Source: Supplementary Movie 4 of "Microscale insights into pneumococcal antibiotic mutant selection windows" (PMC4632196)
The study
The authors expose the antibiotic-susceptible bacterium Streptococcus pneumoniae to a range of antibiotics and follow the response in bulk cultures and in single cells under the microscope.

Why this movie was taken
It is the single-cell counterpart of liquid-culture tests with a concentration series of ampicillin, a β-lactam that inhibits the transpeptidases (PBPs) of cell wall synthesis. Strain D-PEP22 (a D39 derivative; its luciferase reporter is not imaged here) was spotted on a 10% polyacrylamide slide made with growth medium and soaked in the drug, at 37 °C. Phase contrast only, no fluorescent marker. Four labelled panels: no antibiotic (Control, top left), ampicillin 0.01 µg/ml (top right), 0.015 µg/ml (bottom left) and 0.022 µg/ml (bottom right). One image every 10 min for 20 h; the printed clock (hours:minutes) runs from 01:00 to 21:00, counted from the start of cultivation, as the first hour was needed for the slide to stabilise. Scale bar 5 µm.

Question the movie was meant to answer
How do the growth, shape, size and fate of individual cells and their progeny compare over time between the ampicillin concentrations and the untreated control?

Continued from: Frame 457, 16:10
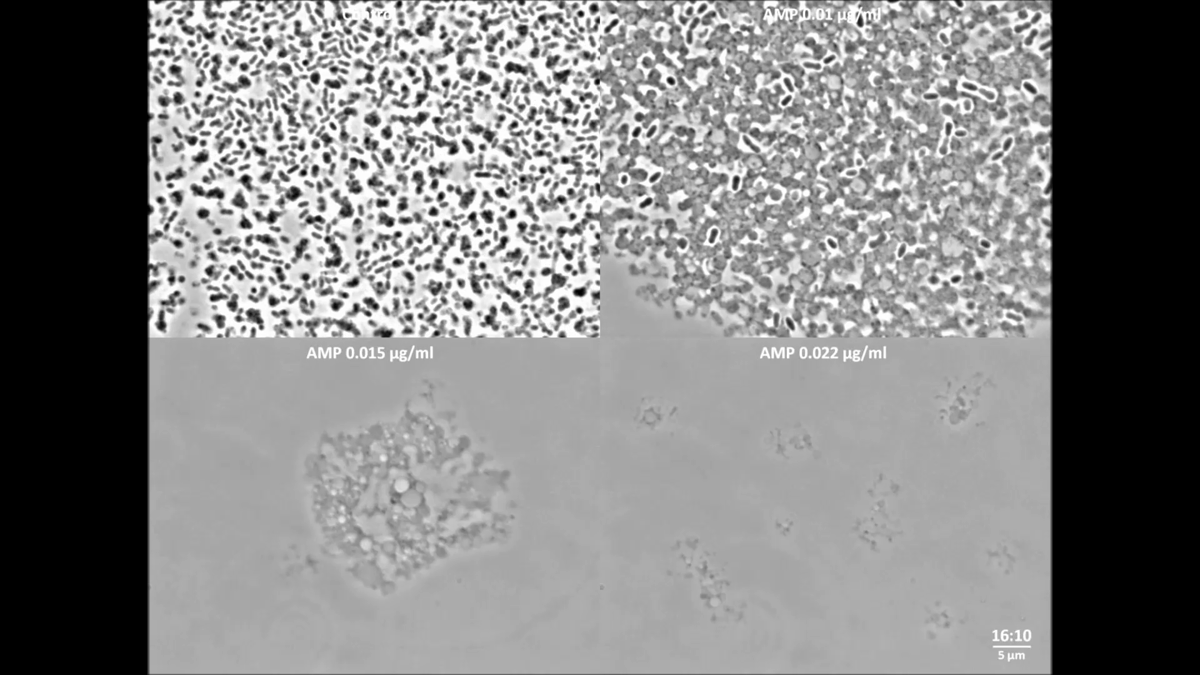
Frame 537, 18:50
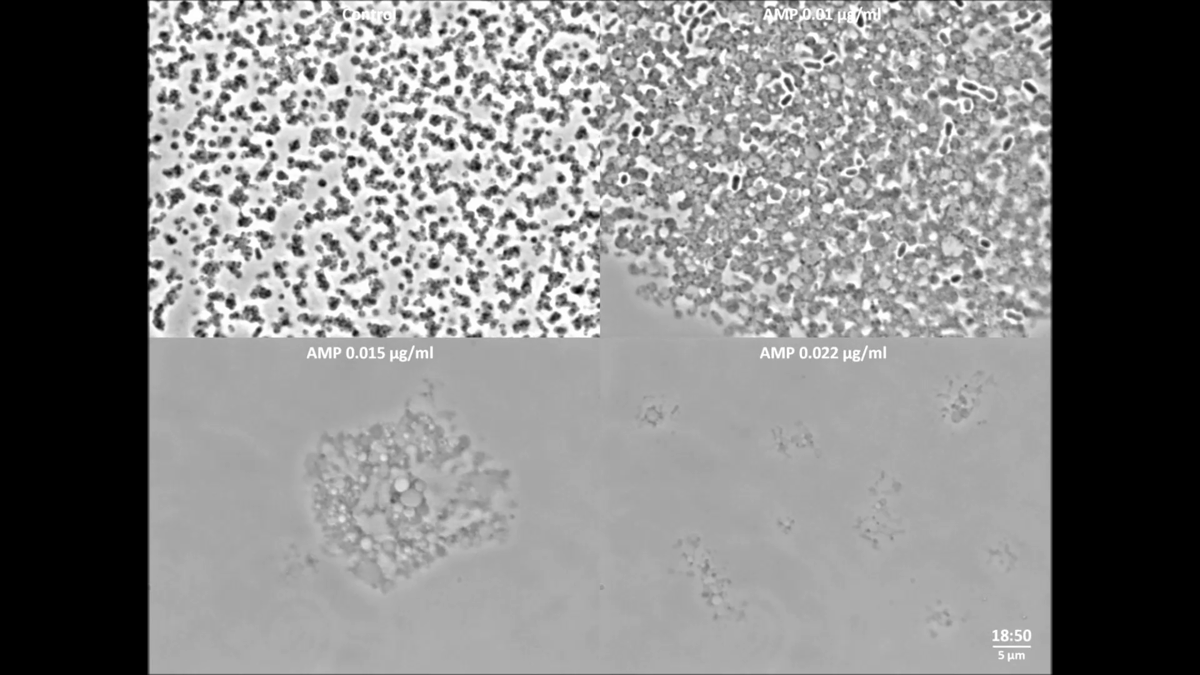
The untreated pneumococci now gather into clumps throughout the lawn, mostly within 50 minutes. Short ovococci still distinct at 16:10 are fewer by 16:30, and by 17:00 most have joined lumpy clusters separated by wider clear gaps. Change then slows: up to 18:50 the clusters largely stay in place, become slightly paler and look more granular, like packed small round bodies. Their total phase-dark cover hardly changes, and they remain far darker than the ghosts at 0.01 µg/ml, so most of the dense cell material is still there. This favours aggregation and stacking, perhaps glued by DNA from a minority that lysed. The slight paling could mean partial loss of cytoplasm by stationary-phase autolysis, which is LytA-dependent in this species (PMC6456293), but a focus change would look similar. Overlap still prevents a count of the dead.

At 0.01 µg/ml, slow scattered killing continues, with perhaps half of the phase-dark cells of 16:10 left. Several interior cells have become ghosts, while the linked pair deep in the colony and some short cells persist without growing. Because the control is changing too, these late losses can no longer be attributed to ampicillin alone. The higher doses show no regrowth.

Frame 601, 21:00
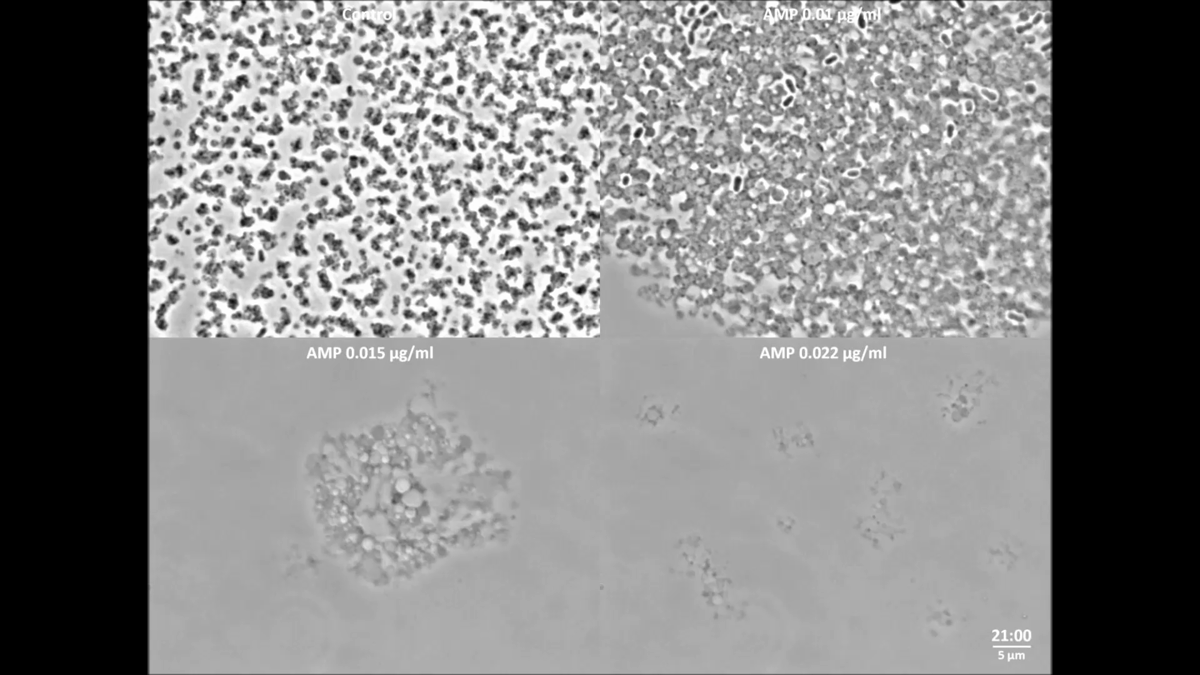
At 0.01 µg/ml, the remaining pneumococci keep dying singly, leaving roughly half of the phase-dark cells seen at 18:50. Isolated interior cells round up and fade into the ghosts. In the linked pair deep in the colony, the dark member lysed by 20:00 while its paler partner keeps its outline, so persistence was only delayed death for at least that cell. A few short cells stay dark without growing; phase contrast cannot show whether they are viable.

The untreated clusters hold their positions and become only slightly more granular. Their rapid rearrangement is over, and they still keep about as much phase-dark cover as the intact lawn had, so many may be aggregated cells with their contents, though partial autolysis cannot be excluded. Ampicillin's effect is therefore clearest in the earlier hours: lysis finished by 04:00 at 0.022 µg/ml and by 09:10 at 0.015, after rods had elongated, whereas at 0.01 colonies expanded first and then died gradually. Neither higher dose shows regrowth, so no visible lineage escaped killing there.

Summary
Pneumococci grow by balancing peripheral wall synthesis, which lengthens the cell, against septal synthesis, which divides it. Untreated cells doubled about every 35 minutes up to 03:50, stayed short, and filled the field by about 05:40. Their lawn stayed even until about 14:20, then drew together into dark, granular clumps, mostly complete by 17:00. Phase-dark cover barely fell, so this looks more like aggregation than mass lysis, although stationary-phase autolysis of some cells may contribute.

Ampicillin probably upset the balance. At 0.01 µg/ml, cell area at first grew as fast as in the control, but in fewer, longer cells. The front nearly stalled around 06:40 and stopped by about 07:10, as the control also settled; lysis accelerated after 07:40, and cells kept dying singly until 21:00.

At 0.015 and 0.022 µg/ml, many cells bulged at midcell by 01:40, consistent with failed septal closure while wall insertion continued, and lysis began by 01:30–01:40. At 0.022, all were lysed by 04:00. At 0.015, survivors grew into rods, two of them reaching roughly 16–21 µm by 06:40, but lysed one after another while still elongating; the last was a ghost by 09:10. Phase contrast shows loss of dense cytoplasm, not the PBPs or hydrolases responsible.

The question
The movie answers this clearly for shape and fate, and partly for growth rate and size. Untreated cells stayed short and proliferated (01:00 to 05:30). At 0.01 µg/ml, elongated progeny formed a large colony (05:30), then mostly became ghosts (09:00, 14:10), with a few dark cells left at 21:00. At 0.015, a minority became long rods (05:30), one remained at 09:00, and none at 14:10. At 0.022, only remnants are left by 05:30. A roughly twofold dose range thus spans proliferation to total killing. Limits are one field per dose, unequal founder numbers, crowding, and no viability test; late deaths at 0.01 also overlap the control's clumping.

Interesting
1. At 0.015 µg/ml, the outer pair that stayed apart was dead by 03:20. The other outer pair grew a chain toward the founder cluster and lost every cell except, apparently, the tip that had reached it, which became a dividing rod. Neighbours or their debris may lower local free drug. Confidence is low, since this is one chain and the cluster simply held more cells. Test by varying founder spacing, or by adding lysate with its PBPs already blocked.

2. At 0.01 µg/ml, lysis accelerated after expansion stalled, while the equally packed control lawn did not lyse. Growth arrest may expose drug-weakened walls to LytA, which is required for both penicillin-induced and stationary-phase lysis (PMC6456293). The timing is well supported, the mechanism is not. Test with a *lytA* deletion, and by renewing medium at constant drug.

3. Cells that lysed under ampicillin left rounded grey ghosts at 0.01 and large pale bodies, some lasting to 21:00, at 0.015, whereas untreated cells left no such ghosts and gathered into clumps that stayed dark. Loss of the even lawn therefore need not mean lysis. DNA from a few lysed cells may glue the rest. Confidence is moderate for the difference, low for the cause, because layering hides single cells. Test with membrane and DNA stains, a viability dye and DNase.

